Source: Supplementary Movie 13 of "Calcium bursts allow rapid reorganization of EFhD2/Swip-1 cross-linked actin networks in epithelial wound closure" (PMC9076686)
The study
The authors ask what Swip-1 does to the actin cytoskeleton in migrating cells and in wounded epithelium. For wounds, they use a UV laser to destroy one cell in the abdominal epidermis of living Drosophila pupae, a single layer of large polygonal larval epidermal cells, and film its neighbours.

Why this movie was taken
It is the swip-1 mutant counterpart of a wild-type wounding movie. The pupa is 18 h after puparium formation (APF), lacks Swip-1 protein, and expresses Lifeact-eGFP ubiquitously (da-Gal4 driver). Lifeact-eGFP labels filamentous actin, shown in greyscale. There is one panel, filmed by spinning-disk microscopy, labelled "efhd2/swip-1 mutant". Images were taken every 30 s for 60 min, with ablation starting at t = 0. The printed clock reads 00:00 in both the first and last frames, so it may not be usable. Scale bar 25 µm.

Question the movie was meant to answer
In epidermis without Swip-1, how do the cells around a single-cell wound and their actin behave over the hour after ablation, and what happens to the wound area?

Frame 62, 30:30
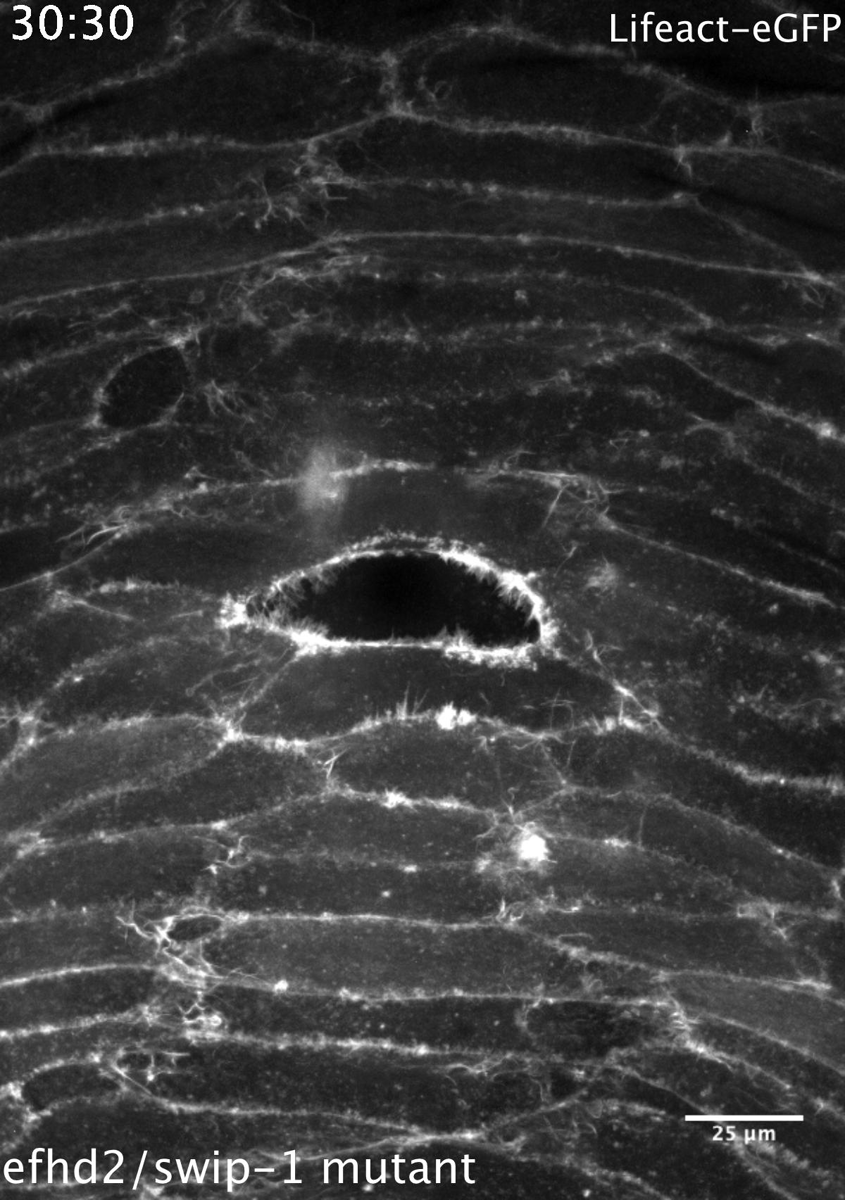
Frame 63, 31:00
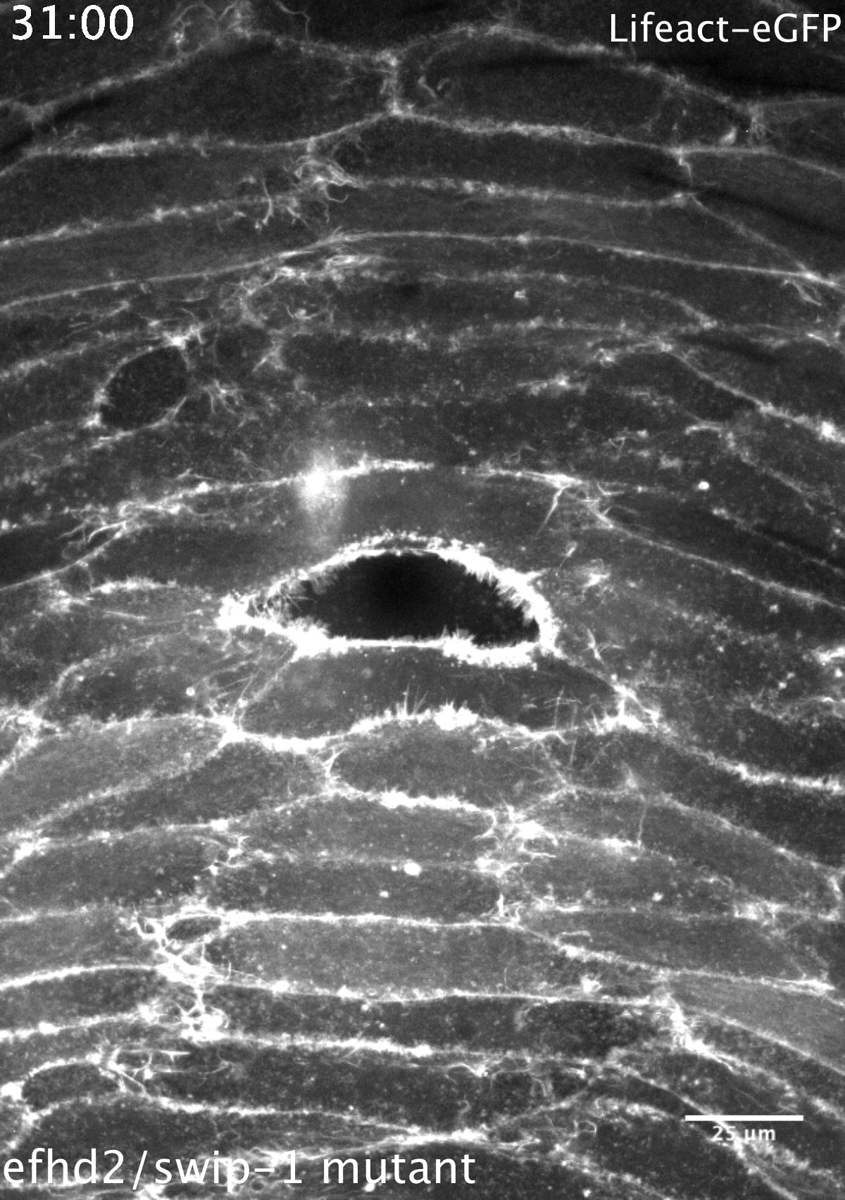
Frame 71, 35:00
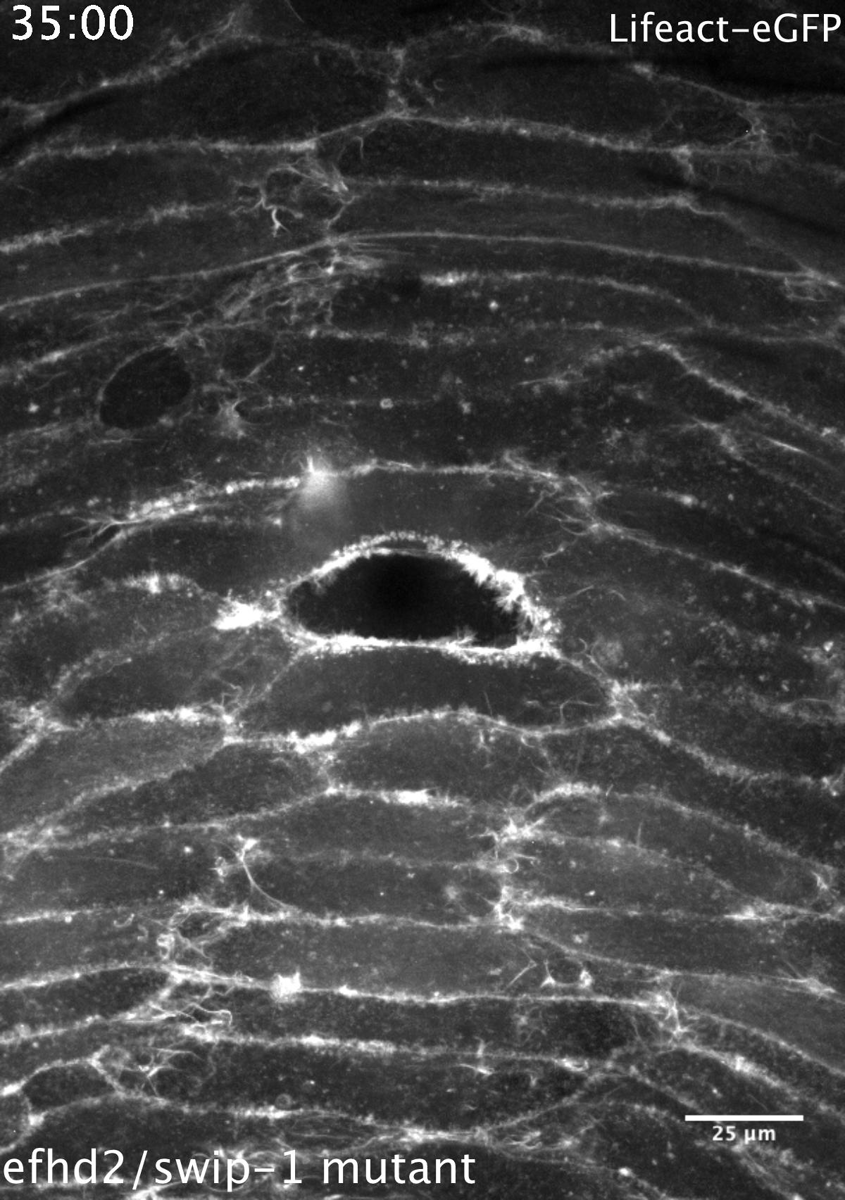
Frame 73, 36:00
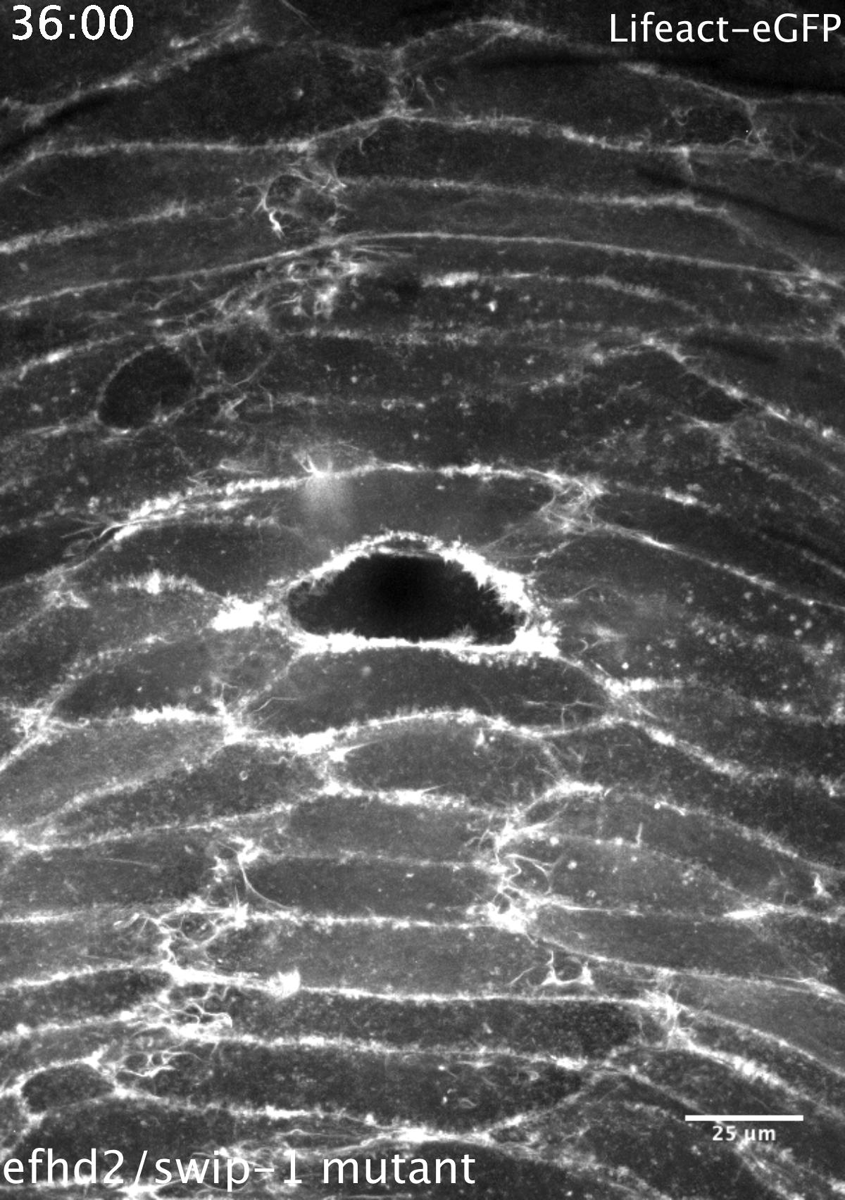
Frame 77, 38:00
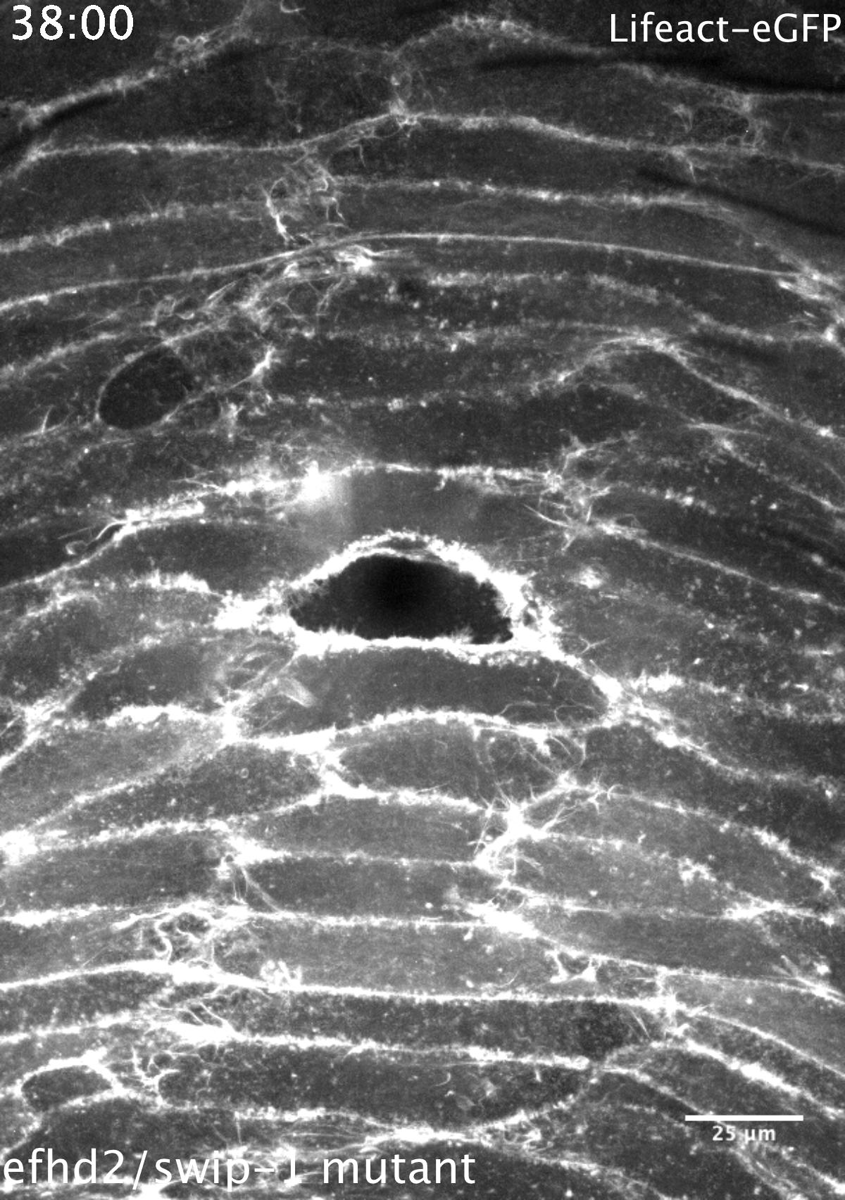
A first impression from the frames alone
The two wound ends seem to close differently: a fixed actin seam at the left, an inward-moving end at the right. At the left, the outer end of the actin-rich seam stays within a few micrometres of the original wound corner for the hour, while the open tip recedes by tens of micrometres. Facing edges that zip together would leave such a seam; a purse string would be expected to drag the corner inward. At the right, the actin mass itself shifts inward by roughly 15 µm, with a single actin-rich junction trailing behind it and no comparably thick seam. Zipping at one end and drawing-in at the other may coexist in one wound. The identity of the new contacts is inferred, because no junction marker is present.

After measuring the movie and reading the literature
Wound ends look different but share one mechanism
In one fly skin wound lacking the actin protein Swip-1, the pointed end closes along a thick actin seam and the other end looks pulled inward, but tissue beside both ends moved in by a similar small amount, and on half of the lines measured at the right, traces of the old edge stayed behind while a new edge formed ahead.

First, what cannot be tested: the movie has no junction, membrane, myosin or depth information, and shows one mutant wound. So 'zipping' and 'drawing-in' are readings of shape, not measured mechanisms.

The left half of the observation holds up. The dim outer limit of the actin stays within about 2 µm of the old corner while the open tip retreats about 20 µm. Spikes from two facing edges fill the narrow corner at about frames 57-76, leaving a line 3-6 µm wide. The brightest actin in it does move inward by 9 µm.

The right half is correctly seen: the bright mass moves 13-14 µm. But the contrast drawn from it is weak. I measured tissue movement with a method checked by injecting known shifts. Beside the right end it moved in 4.7 µm, beside the left end 4.3 µm, and the strip over the old right margin 3.0 µm. So drawing-in exists, is similar at both ends, and explains only about a third of the right front's advance. In addition the right band splits from about frame 70. On 4 of 8 right profiles and 3 of 5 lower ones, an actin peak persists at the old margin while the front moves on, against a control hit rate of 0.09 and 0.01. Half of the right profiles and all 3 top ones do not show it, so this is local. The trailing line is an old cell boundary, visible by frame 8-11, that lengthens. A late smooth arc at right suggests that contraction joins in.

The contrast does not repeat in full in either other wound movie. Acute left ends bridge or leave a thick tail in 3 of 3 wounds, but in wild type the blunt end also builds a long band with a temporarily fixed outer edge, and in the Swip-1-eGFP wound the acute end itself moves in about 4 µm. Nothing ties the pattern to loss of Swip-1.

The source paper reports lamellipodia with contractile bundles and plots area; its Figs 4, 5 and 7 show no analysis of ends. Zippering with actin at the seam is published in Clytia, and mixing of crawling and purse string by local curvature in sheets and fly notum.

Verdict: a real visual asymmetry in one wound, most likely from corner shape with protrusion and modest contraction at both ends. A decisive test would image E-cadherin and myosin in depth, in wounds with chosen corner shapes.

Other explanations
1. Zip at left, purse-string drawing-in at right, as written (about 25%). For: bright right mass moves about 13 µm; tissue at right moves 3.0-4.7 µm inward; half of the right profiles show no remnant; late smooth arc; the source describes laterally contracting bundles. Against: left tissue moves in by the same amount (4.3 µm), and the strip over the old right margin moved only 3.0 µm; a remnant persists in 4 of 8 profiles. A combination of explanation and rival, with late contraction at right, remains possible.

2. Pure purse string everywhere (about 4%). Against: fixed dim outer left end, remnants.

3. Projection/focus or display artefact (about 8%): the two right bands could be edges at different depths, and the movie has no z information; Methods on wound imaging give no z detail in the passages read. Clipping inflates bright widths.

4. Swip-1-specific effect (about 3%): acute-end tail or bridging is also in the two non-mutant movies; one wound per movie, so not testable.

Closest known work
Nearest: PMC5735930 (opened, passages): in Clytia wounds lamellipodia meet, zipper, and actin accumulates at the seam. Same as the left end; differs in organism and in not comparing two ends of one single-cell wound in the passages read.
PMC4510701 (opened, passages): crawling and purse string coexist round one gap according to edge curvature, in vitro and in Drosophila notum; its model contrasts edge-led (sharpening) with corner-led closure. Essentially the finding's logic; differs in gap size and type.
PMC8126771 (opened, passages): two zippering points of the mouse hindbrain neuropore advance unequally because of apex geometry, with crawling plus purse string.
PMC11519390 (opened, wound section): same single-cell assay; lamellipodia then actomyosin ring; nothing on the two ends in the passage read.
PMC7614165, PMC3314956: abstracts only.
Left as new: a description of one mutant single-cell wound whose ends look different, and the stationary actin remnant on part of its old margin.

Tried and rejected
Optical-flow landmarks: slipped off moving edges, no control; replaced by correlation with injected shifts, whose near-right boxes failed the control in mutant and wild type and were dropped. First version of that test crashed. Radial edge scan: missing or jumped rays, not used. Dark-hole segmentation before about f57 is confused by dead-cell haze; later hole area 623 (f61) to 326 µm² (f121). A universal left-behind margin was rejected: top 0 of 3, wild-type lower 0 of 10. A fixed seam as a general acute-corner rule was rejected: the outer edge moves inward about 4 µm in the Swip-1-eGFP wound and is noisy in wild type.

